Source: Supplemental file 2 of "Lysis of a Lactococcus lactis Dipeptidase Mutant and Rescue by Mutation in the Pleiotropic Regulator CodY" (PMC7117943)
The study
The authors delete pepV, which encodes an enzyme that cuts dipeptides into amino acids, and test how this affects growth and cell shape in medium with much glycine. Glycine can weaken the cell wall; sucrose is added as an osmotic stabiliser.

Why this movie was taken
Three strains were filmed at 30°C on a thin slab of SMGG agar (M17 with glucose, 0.5 M sucrose and 1.5% glycine): wild-type MG1363, the deletion mutant MGΔpepV, and MGΔpepV*, derived from MGΔpepV by repeated cultivation in SMGG. The caption does not say which strain this is. File order would suggest Movie S1, probably the wild type, but this is unsure and either mutant is possible. The view is a single panel, apparently phase contrast (100× objective), without fluorescent markers. Images were taken every 10 min, for up to 11 days across the movies; many file frames are repeats. No clock or scale bar is visible in the two frames checked.

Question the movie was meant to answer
What happens over time to the number, shape and appearance of cells on high-glycine agar?

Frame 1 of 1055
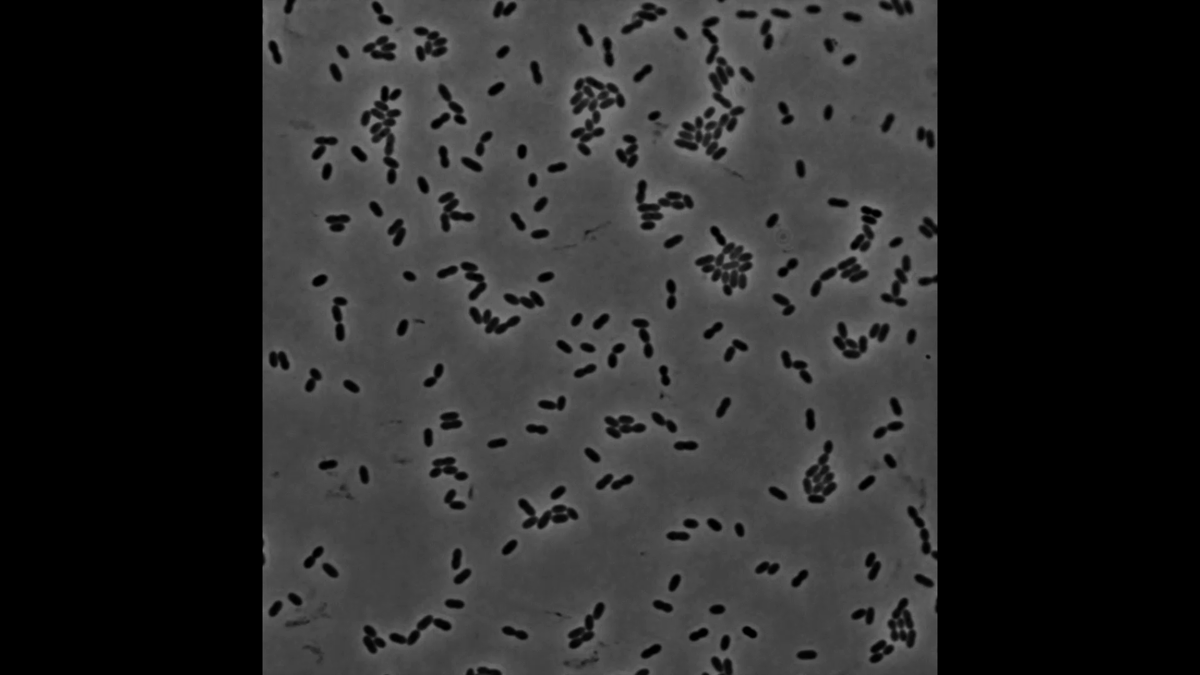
These are *Lactococcus lactis* cells, ovoid Gram-positive bacteria held in shape by a peptidoglycan wall against turgor. In ovococci generally, wall synthesis near midcell both elongates the cell and builds the septum, and incomplete daughter separation leaves pairs and chains. Abundant glycine can replace alanine in the peptide stems of the wall, giving precursors that cross-link poorly. PepV cuts dipeptides into free amino acids, so its loss may shrink the alanine pool that competes with glycine. Sucrose in the agar lowers the osmotic pressure difference across the wall, so a weakened cell may swell rather than burst. The movie tests whether this strain can keep building a sound wall and multiplying.

At the start the population looks intact: the cells are evenly phase-dark, as expected of dense, retained cytoplasm, and ovoid, with no evident swollen spheres or pale ghosts. Many are pinched at midcell or paired end to end, so they were caught in division or have not fully separated. Most lie as singles, pairs or short chains, with a few one-layer clusters of up to about twenty cells. Those clusters may have grown on the agar or been deposited together; one frame cannot tell. The slightly paler cells inside them are probably a phase-contrast effect of crowding. Normal shape here does not identify the strain, since glycine damage may need further growth to appear.

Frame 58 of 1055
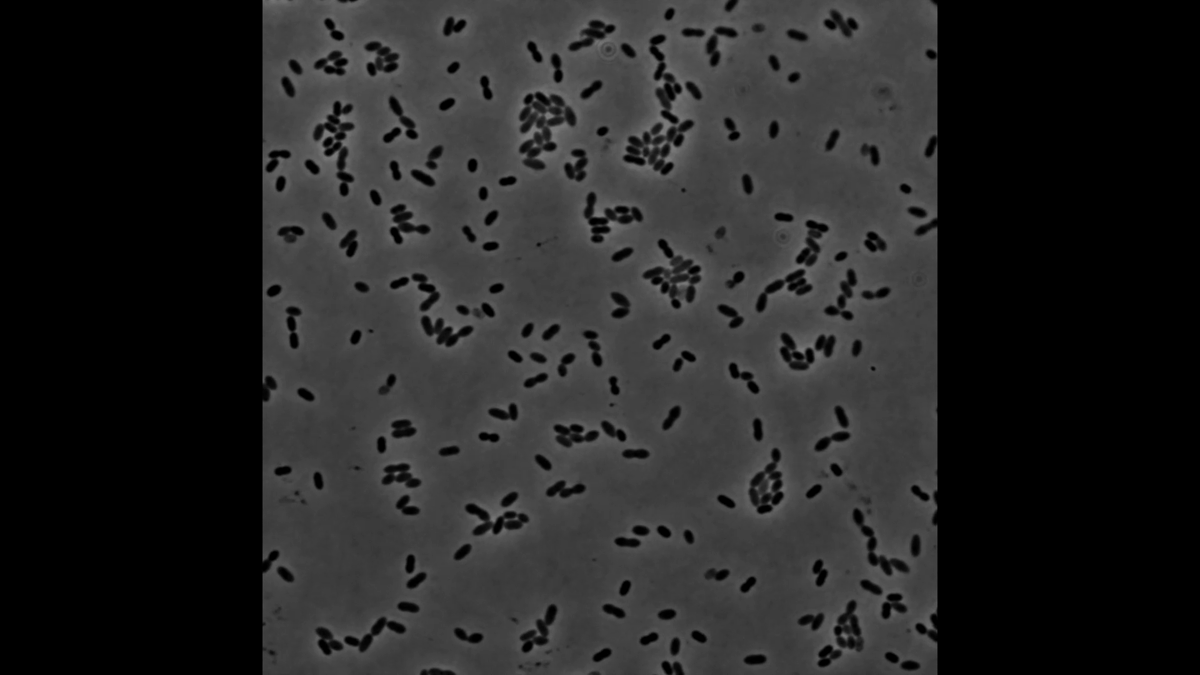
The cells are still not multiplying, and a minority are losing their cytoplasm. The same singles, pairs and clusters can be matched through the field's drift, with no general doubling. Some cells have become modestly longer or plumper, so some wall extension or swelling continues without productive division. One pair below the central cluster has bent from a straight line into a V, probably as its cells enlarged or partly separated.

Several cells have faded to pale ghosts, some early and others later, which fits leakage or lysis after the envelope failed. In several pairs only one partner fades while its sister stays dark, so the septum had already sealed off two compartments. The ghosts stay roughly ovoid, suggesting that much of the wall survives. Poor cross-linking from glycine, with autolysins enlarging the gaps, could explain this; prophage lysis or prior damage could too. Within the central cluster, some paling is now also real density loss, not just crowding. Stalled growth could mean sensitivity or a long lag, so the strain remains uncertain.

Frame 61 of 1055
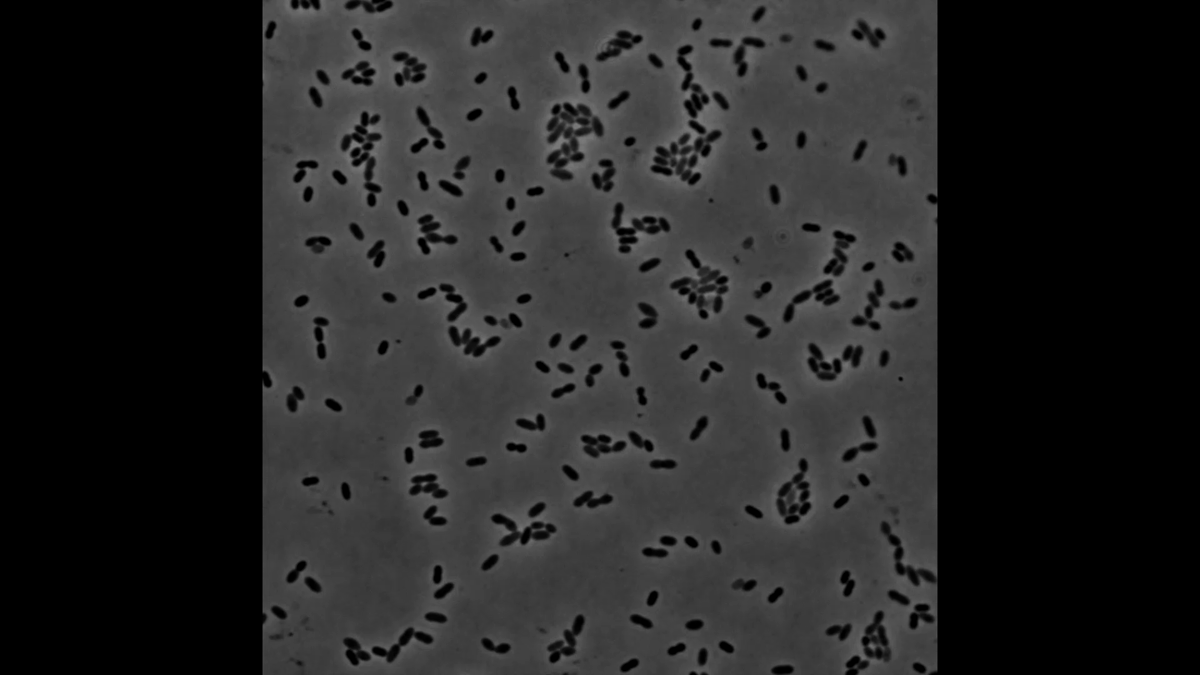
The population is in the same state as before: the cells neither divide nor visibly lyse over this short interval. The same singles, pairs and clusters can be matched one to one, and the whole field has shifted together, so the cells at the upper edge have come into view rather than been born. Because each image is held for two or three file frames, this probably spans two 10-minute steps. Healthy *L. lactis* in rich medium often needs the better part of an hour to double, so the lack of division here adds little to the evidence for stalled growth.

The existing ghosts keep their ovoid outlines, and their dark sister cells stay dark. The dead cells' walls are therefore not falling apart quickly, and one partner's failure has not yet spread across the septum. Lysis probably strikes cells one at a time, at long intervals, rather than as a population-wide burst. The strain remains uncertain.

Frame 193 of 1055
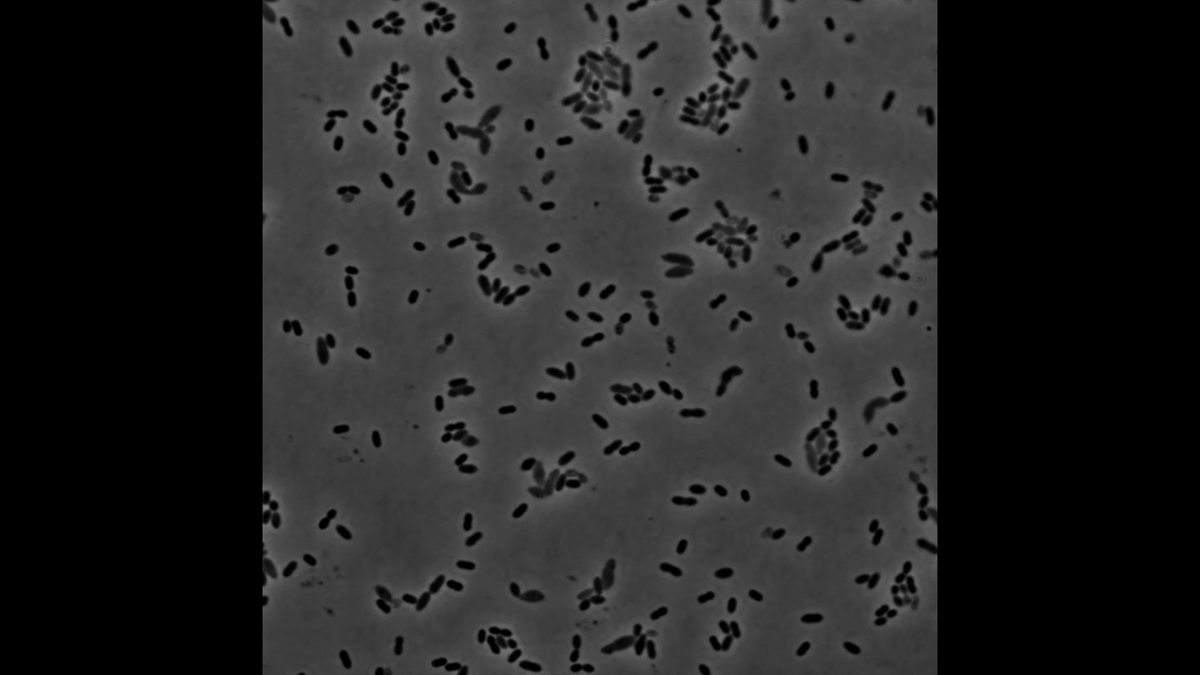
A minority of cells is now growing without dividing, while most of the population stays arrested. The two cells of the V-shaped pair below the central cluster have steadily become long, broad spindles with no clear new septum. Elsewhere, cells have become curved or club-shaped. One group looks Y-shaped, but it is not a branching cell: a long spindle folds step by step at mid-length beside a second spindle that arose separately. Wall insertion therefore continues but is probably poorly confined to midcell, with septation lagging. Poorly cross-linked, glycine-containing peptidoglycan that yields unevenly to turgor would explain this. The enlarged cells are also greyer than their compact neighbours, so their cytoplasm is probably more dilute.

Other cells fade without enlarging, including both members of some pairs and single members of chains, so swelling is not a necessary step before content loss. Fading remains scattered, as suggested earlier. The many unchanged dark cells may be dormant and so spared growth-dependent wall damage. This looks glycine-sensitive, but this much glycine could also slow a wild type, so it does not favour any strain.

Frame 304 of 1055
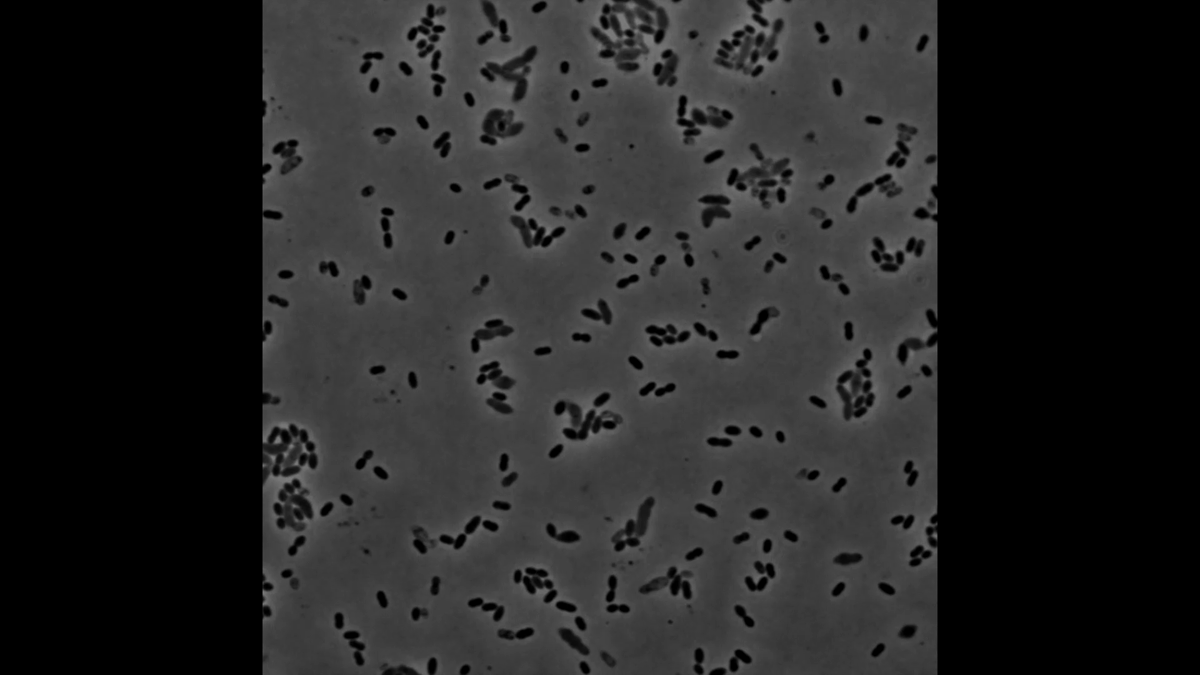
Growth without productive division is spreading to a few more cells, and for some of the enlarged cells it now ends in loss of contents. One end cell of a short chain has lengthened into a club, while others have become lumpy or bent, and cells in the large upper cluster have grown and pushed it wider. In the V-shaped pair, one partner has become darker with shallow pinches, perhaps attempted septa, while the other stays pale and buckles. Sisters in the same surroundings thus diverge, so wall insertion is probably uneven within and between cells.

A large spindle near the lower edge and a broad cell at the left, both still dark before, are now pale and mottled. Their outlines persist, which fits leakage through a weakened envelope rather than wall dissolution. Some compact singles fade too, so enlargement is one route to death, not the only one. Most compact cells remain dark and undivided. The strain is still unidentified.

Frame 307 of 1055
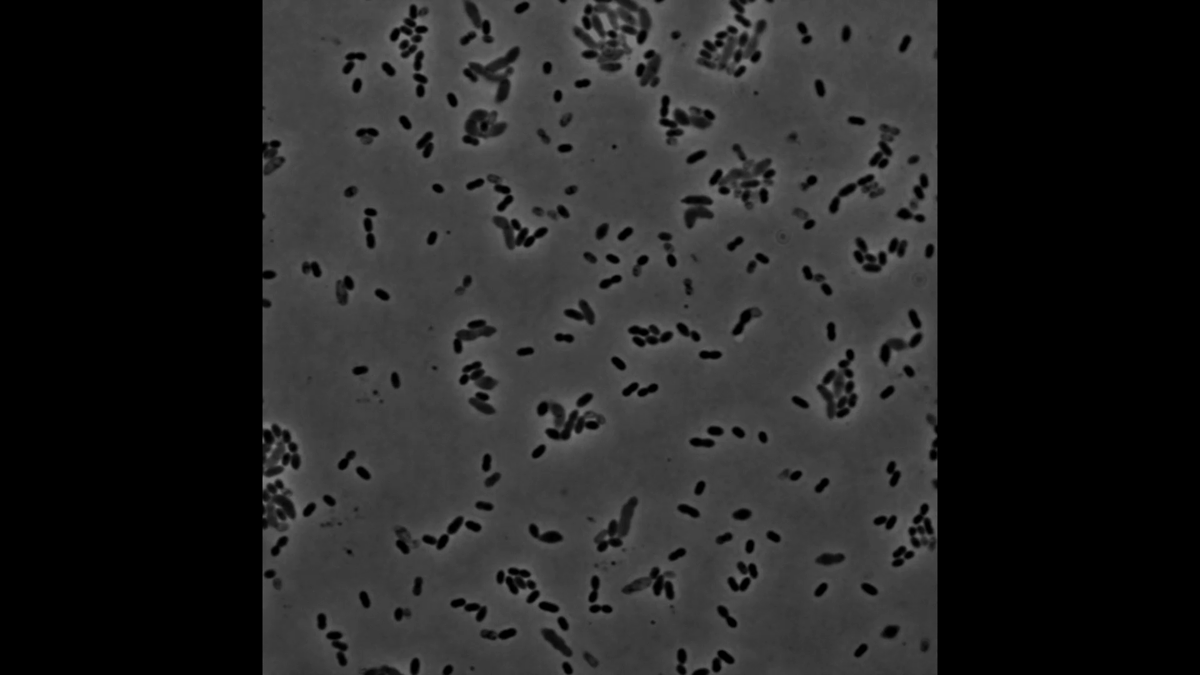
The population did not visibly change over this short interval, which may be only one 10-minute step. The whole field has shifted together, so cells at the right edge have come into view rather than been born. The same compact singles, pairs and chains can be matched one to one, with no new division and no clear new loss of contents.

The enlarged cells hold their shapes too: the V-shaped cell stays bent and grey beside its darker spindle partner, and the Y-shaped group and clubs are no longer or wider. Their deformation is therefore slow, as expected if a weak wall is extended gradually by limited insertion rather than bulging suddenly under turgor. The sucrose probably helps by keeping the osmotic load low. Dark cells still sit directly against ghosts, so a dead neighbour does not quickly harm them. This interval adds nothing on the strain's identity.

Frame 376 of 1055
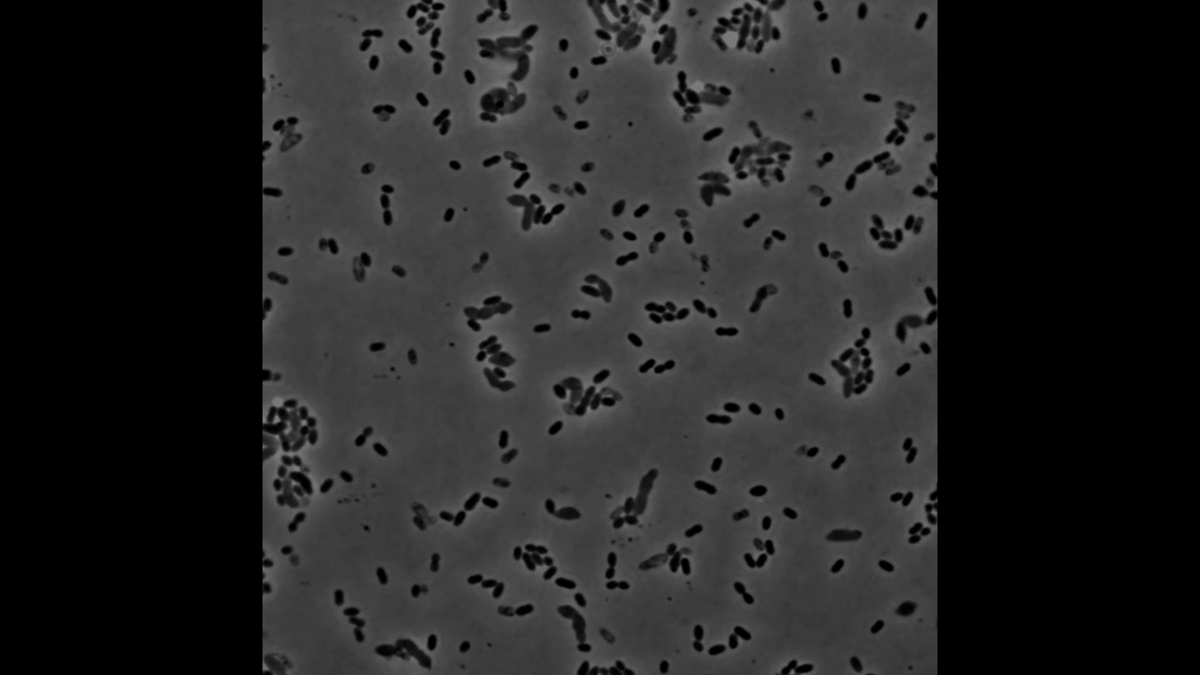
Wall growth without productive division continues in the same minority of cells, and it is increasingly lopsided. In one compact pair near the middle, one member lengthens step by step and curves into a hook, while its sister changes much less. A club at the end of a short chain gains a sideways arm because its outer part swings about a constriction until it lies across the rest, so this is a hinge between two segments rather than a branch. A late septum at the constriction, and buckling against neighbours as both segments lengthen, would produce this. The spindle beside the V-shaped cell has broadened, become pointed and paled, so its earlier pinches have not yielded visible daughters.

More compact singles fade without enlarging, again scattered, while most others stay dark and undivided. One lumpy, mottled cell toward the lower right has instead become a longer, darker, smoother rod, so mottling does not always mean irreversible content loss, though focus may contribute. The interval strengthens the case for glycine-impaired wall assembly and division, but still does not identify the strain.

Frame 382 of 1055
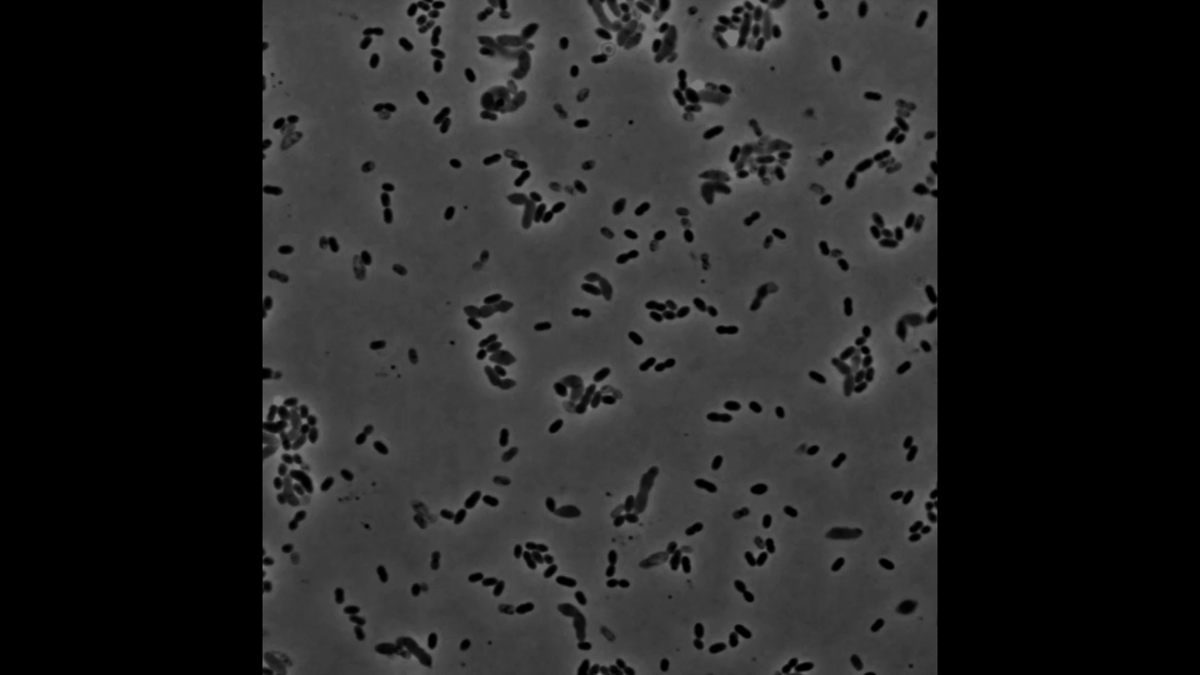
The population did not visibly change over these few frames, which may span only one or two 10-minute steps. The compact singles, pairs and chains can be matched one to one, with no completed division and no clear new loss of contents. The hooked cell in the middle pair, the clubs and the V-shaped cell with its pointed partner keep their shapes, so their deformation still looks like slow wall extension rather than sudden bulging.

One bent cell to the right of the middle stays dark along most of its length but pale at its hooked end. A completed septum probably separates a leaking compartment from an intact one, as in the half-faded pairs, although a local difference in thickness or focus could look similar. The ghosts keep their outlines beside dark neighbours, so their remaining walls are not breaking down quickly. This short pause does not show that growth has stopped, and the strain remains unidentified.

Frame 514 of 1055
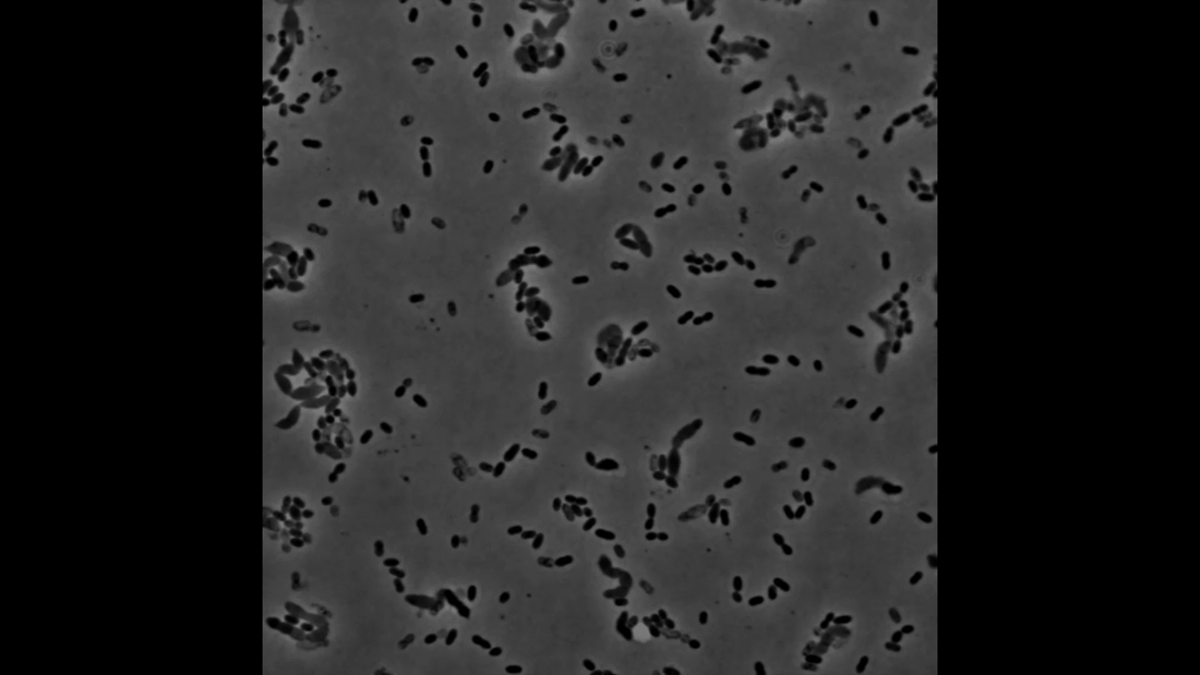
Wall growth continues in the enlarged minority, and some of these cells now show late or incomplete division. In the middle pair, the hooked cell keeps curling until it almost closes a ring around its sister, as sustained faster growth on one flank would produce. The club at the end of the lower chain bends into an S, and the lone rod toward the lower right lengthens and curves. A long cell below the middle now has a deep pinch between two segments, probably a slow septum. In the Y-shaped group, several rods now lie side by side, as expected of separate cells that elongate next to one another.

Other cells widen: the V-shaped cell closes into a broad, rounded body beside its pale partner, as loss of directed wall insertion or weak cross-linking would allow. The half-pale bent cell has now faded along its length, so its darker part also failed. Most compact cells remain dark and undivided, perhaps dormant. The pattern still fits glycine stress without identifying the strain.

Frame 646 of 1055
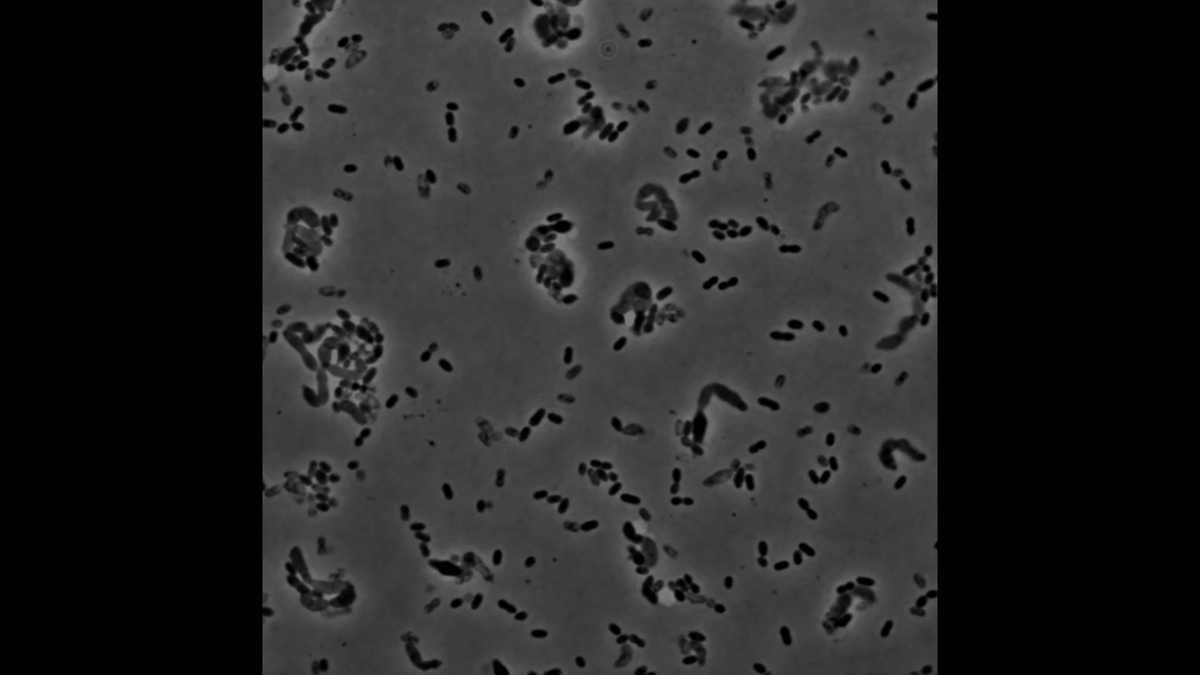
The enlarged minority keeps growing as long, bent and lobed cells, without releasing compact daughters. The middle pair does not close into a ring: its arms lengthen, fold and become a pale, looped body with several lobes. Earlier I favoured one-sided growth, but this folding suggests that attached cells buckling as they elongate also contribute. The lobes may be incomplete septa. The long cell below the middle also bends sharply as its upper segment lengthens, the lone rod at the lower right curls into an arch, and cells in the large left cluster wind past one another.

Viability still diverges, even along one body. The S-shaped club in the lower chain resolves into two dark ends and a middle part that turns pale and mottled, so septa had already divided it. One partner of a plump pair below the middle fades while the other stays dark, and near the lower left one enlarged cell pales beside a dark spindle. Most compact cells remain undivided. Bright patches beside thick groups are probably pockets where cells lift the agar, not swollen cells. Poor septation with continued wall synthesis still fits glycine stress, but the strain remains unidentified.

